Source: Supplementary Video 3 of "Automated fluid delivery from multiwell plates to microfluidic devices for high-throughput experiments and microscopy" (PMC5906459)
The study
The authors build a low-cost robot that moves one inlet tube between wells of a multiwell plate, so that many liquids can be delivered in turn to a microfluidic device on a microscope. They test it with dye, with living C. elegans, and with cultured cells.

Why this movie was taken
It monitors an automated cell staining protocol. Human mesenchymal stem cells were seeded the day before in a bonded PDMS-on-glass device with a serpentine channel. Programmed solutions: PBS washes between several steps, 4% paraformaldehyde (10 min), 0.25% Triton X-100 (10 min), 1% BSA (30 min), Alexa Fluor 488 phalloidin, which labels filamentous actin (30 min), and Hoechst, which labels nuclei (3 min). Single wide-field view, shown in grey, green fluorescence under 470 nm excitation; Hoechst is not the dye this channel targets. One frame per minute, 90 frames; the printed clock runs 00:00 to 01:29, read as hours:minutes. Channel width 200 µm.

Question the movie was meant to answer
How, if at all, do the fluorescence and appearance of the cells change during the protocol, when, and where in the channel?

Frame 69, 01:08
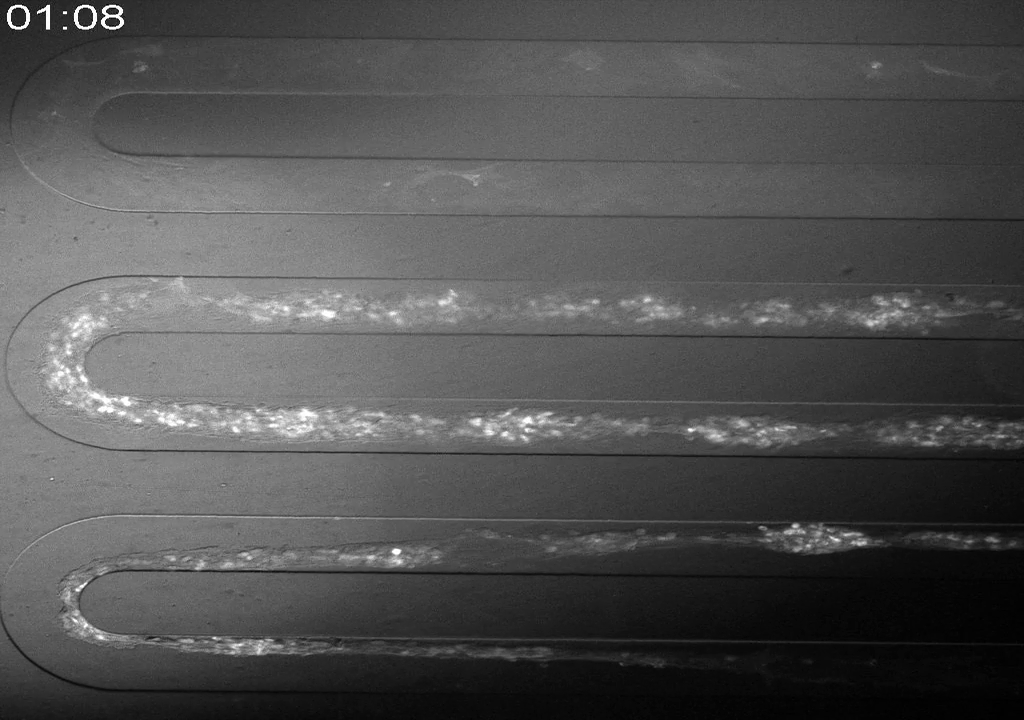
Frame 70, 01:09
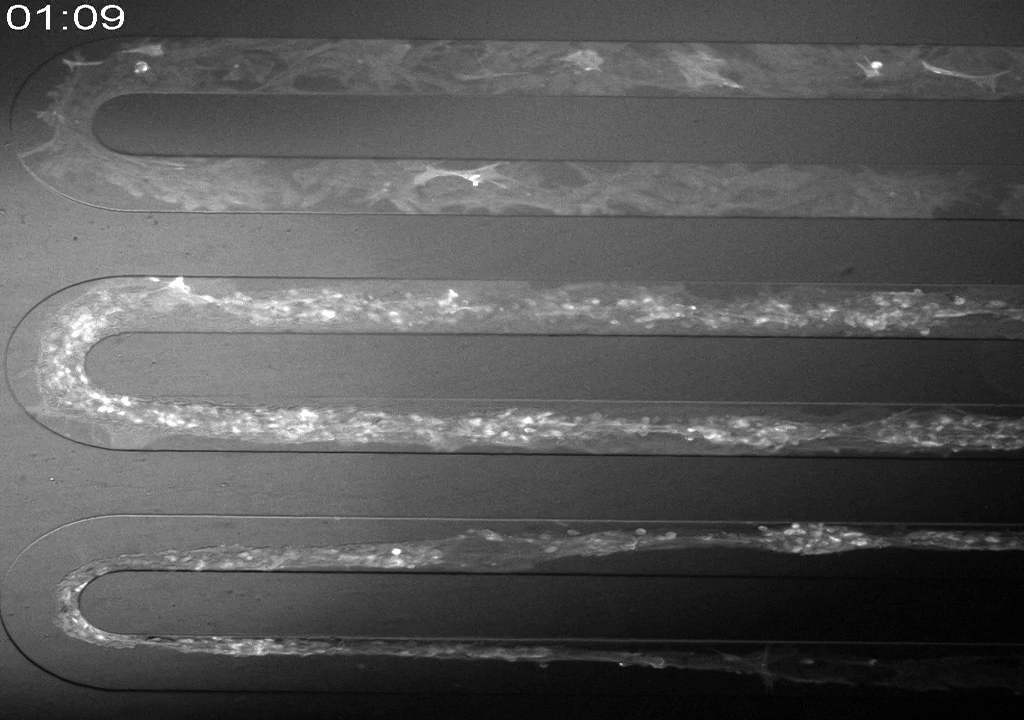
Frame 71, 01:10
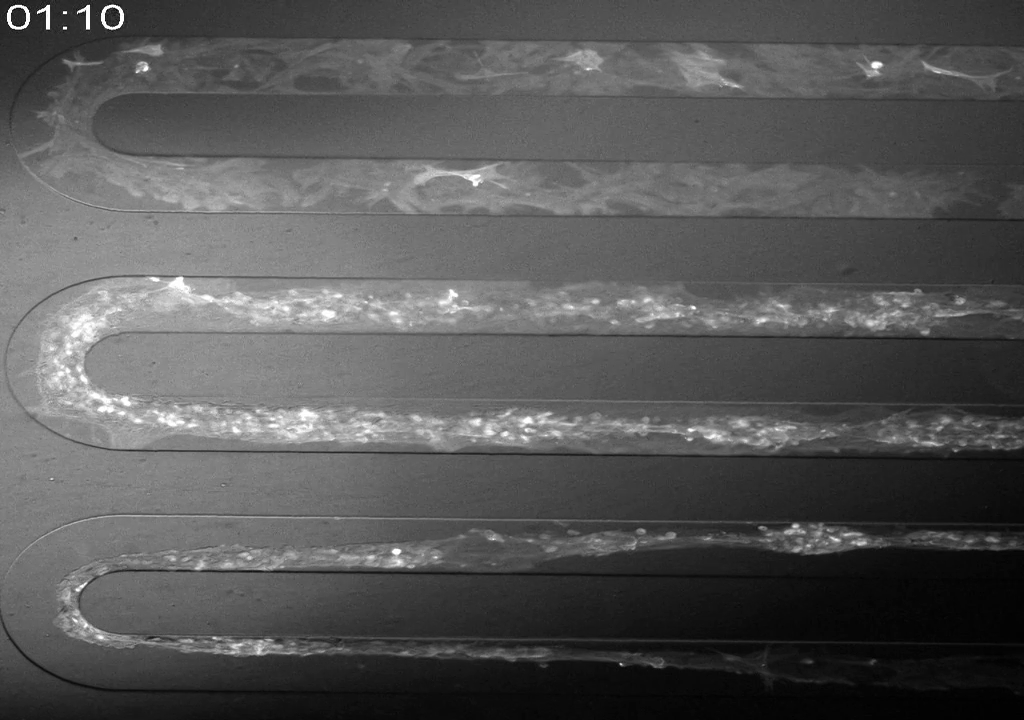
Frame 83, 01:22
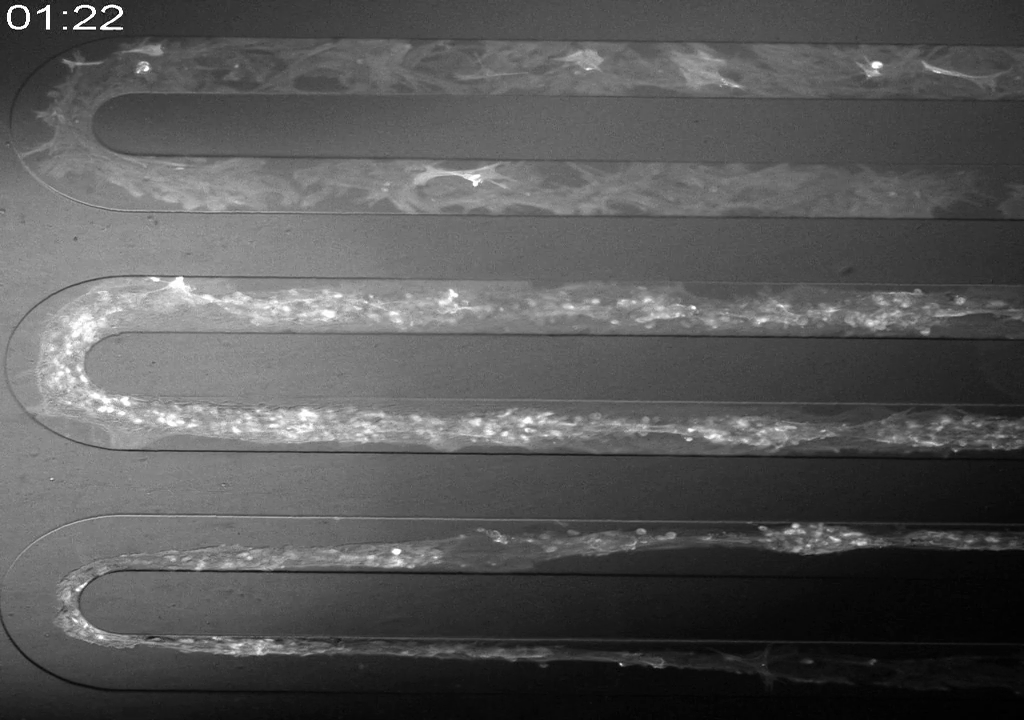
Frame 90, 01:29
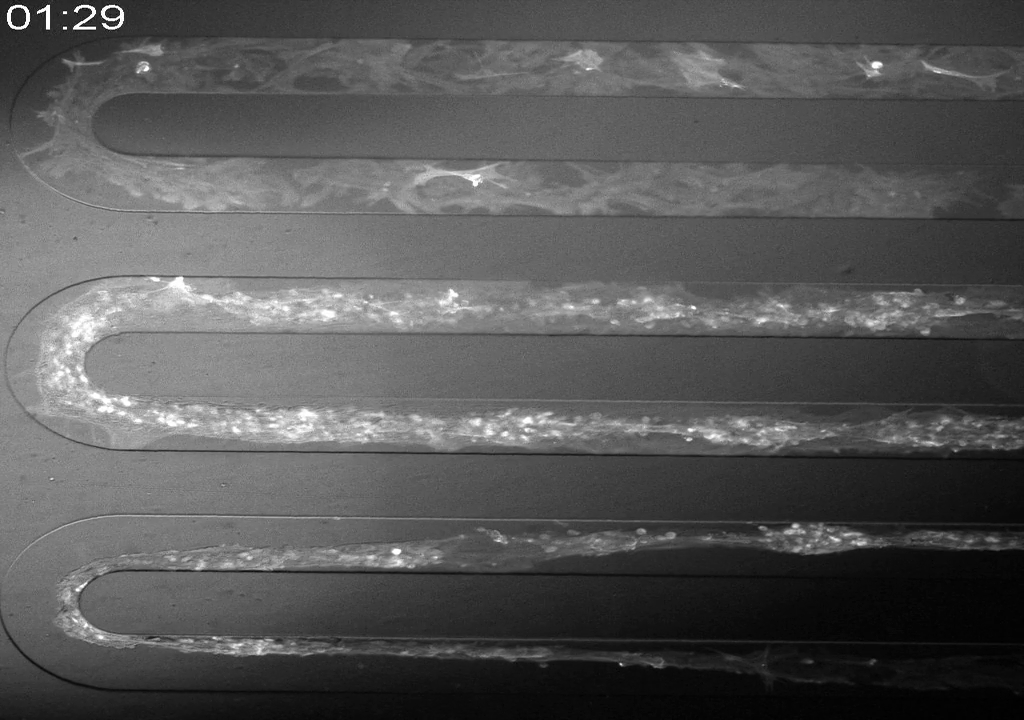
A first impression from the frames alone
The actin-labelled sheet has a scalloped outer edge at the bend, pinned to the wall by pointed processes. Seen: once phalloidin binds, the upper-loop carpet fills the straight arms nearly wall to wall. At the bend its outer edge is serrated, with points reaching toward the outer wall and concave gaps between them. Established: concave arcs between pinned points are typical of contractile cell sheets held at discrete adhesions. Inference: the sheet may be starting to peel from the outer wall where curvature directs tension inward, an early stage of what produced the inner-wall cord in the lower loop. Sparse seeding on the outside of the bend could also give gaps.

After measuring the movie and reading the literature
Stem-cell sheets leave bare outer bends
At all three bends in view, the stem-cell sheet covers the inner wall and leaves part of the outer side bare, as if it had pulled away there, although the flagged upper sheet shows no movement while filmed and the cause was not tested.

The tests this idea most needs cannot be run here: there is no myosin inhibition, no adhesion label, no right-hand bend and no imaging before frame 1. The one test available for 'starting to peel' came out against it. The flagged upper sheet stays within about 0.2 um (median) from frame 1 to frame 20.

What is seen is solid. When phalloidin binds, the upper sheet nearly fills the straight arms but stops short of the outer wall at the bend, while the inner wall is covered. Some 72% of the bend's outer wall has a gap wider than a fifth of the channel; in the middle loop it is 51%. Eight straight walls of those loops have 0-17%, and neither bend has an inner gap. The margin is small for the middle loop by mean gap, 0.21 against a highest straight value of 0.19. The lower bend has a larger gap, but its arms are bare too, and part of the strand lies nearer the outer wall. So all three bends have the gap, and in two it is special to the bend.

The edge is truly scalloped but mixed: 42-48% concave, about a third convex, and four of six tips near the wall. Its rounded lobes look like spreading cells. It is steady after frame 71, and drift is negligible.

Past contraction is the best guess. Cells are heaped inside the middle bend while its outer strip is bare, and thin strands cross that strip. In the first minutes the middle sheet moves off the outer side: 51 of 51 overlapping patches, up to about 6 um near the apex, then a small reversal and a stop. But this is one bend of three. A plain rightward shift explains the motion better than uniform radial shrinkage, so a push by flow or handling remains possible. The lower sheet moves outward instead, 34 of 34 patches around frames 7-10; fixative arrival is a plausible but untested reason. Concave edges are not consistently richer in actin, and such arcs can form without myosin IIA. Tilt during settling could also clear the left side of every left-hand bend.

The source paper reports none of this. The nearest work found that epithelia in curved tubes detach preferentially on the outer side and that detachment needs myosin activity; the chord model offers the geometry. What is left as new is the cell type, the channel and the one-day timing, in one device. That the upper edge is an early stage of the lower cord is an untested sequence.

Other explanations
(a) Uneven seeding or incomplete spreading, about 30% for the upper loop. For: sparse layer, static edge, convex lobes, bare runs in the straight arms. Against: 0.72 of the bend's outer wall bare against 0.03-0.13 on the upper loop's straight walls, and the heaped middle loop shares the gap. A sideways tilt while cells settled would clear the left side of every left-hand bend; not excluded. (b) Retraction set off by handling (warm medium to room-temperature PBS, tubing, flow), about 30% as trigger, compatible with contraction. For: middle-loop change is largest at frames 1-2 and decays. Flow or pressure pushing the thick middle mass sideways also remains possible, since translation fits best. (c) Fixation or swelling, about 5% as cause of the gaps: the upper sheet is still through that period, and the lower sheet shifts outward, not inward. (d) Missing stain or imaging artefact, under 3%: stable for 20 min, and stained processes cross the gap.

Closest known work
Nearest: PMC6398478 (opened): MDCK and J3B1A epithelia in curved alginate tubes detach preferentially on the outer side of bends; MDCK detachment stopped under blebbistatin. Same: outer-bend gap and proposed tension cause. Differs: closed epithelial tubes over days; not every condition favoured the outer side. Left as new: hMSC sheets in a glass-floored PDMS channel one day after seeding, with no myosin test. PMC3350529 (opened): chord model, tension presses cells onto convex surfaces and bridges concave ones; differs: bone-cell growth in ceramic pores over weeks. PMC10008632 (opened): smooth-muscle sheets retract and tear off, slowed by blebbistatin; differs: no bends in the passages read. PMC8391736 (opened): concave actin arcs in single U2OS cells, even without myosin IIA.

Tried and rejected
My first report said the middle sheet moved radially with almost no motion along the channel; that came from a median that cancelled opposite signs, and a check corrects it. First curvature run traced the wrong upper contour, redone in a check. Pre-stain texture against stained processes was no better than shifted controls, so the pre-stain presence of each process rests on visual traces only. Brightness-threshold edge position rejected because fading shifts it. Searches on concave-wall peeling and fixation retraction gave nothing relevant.

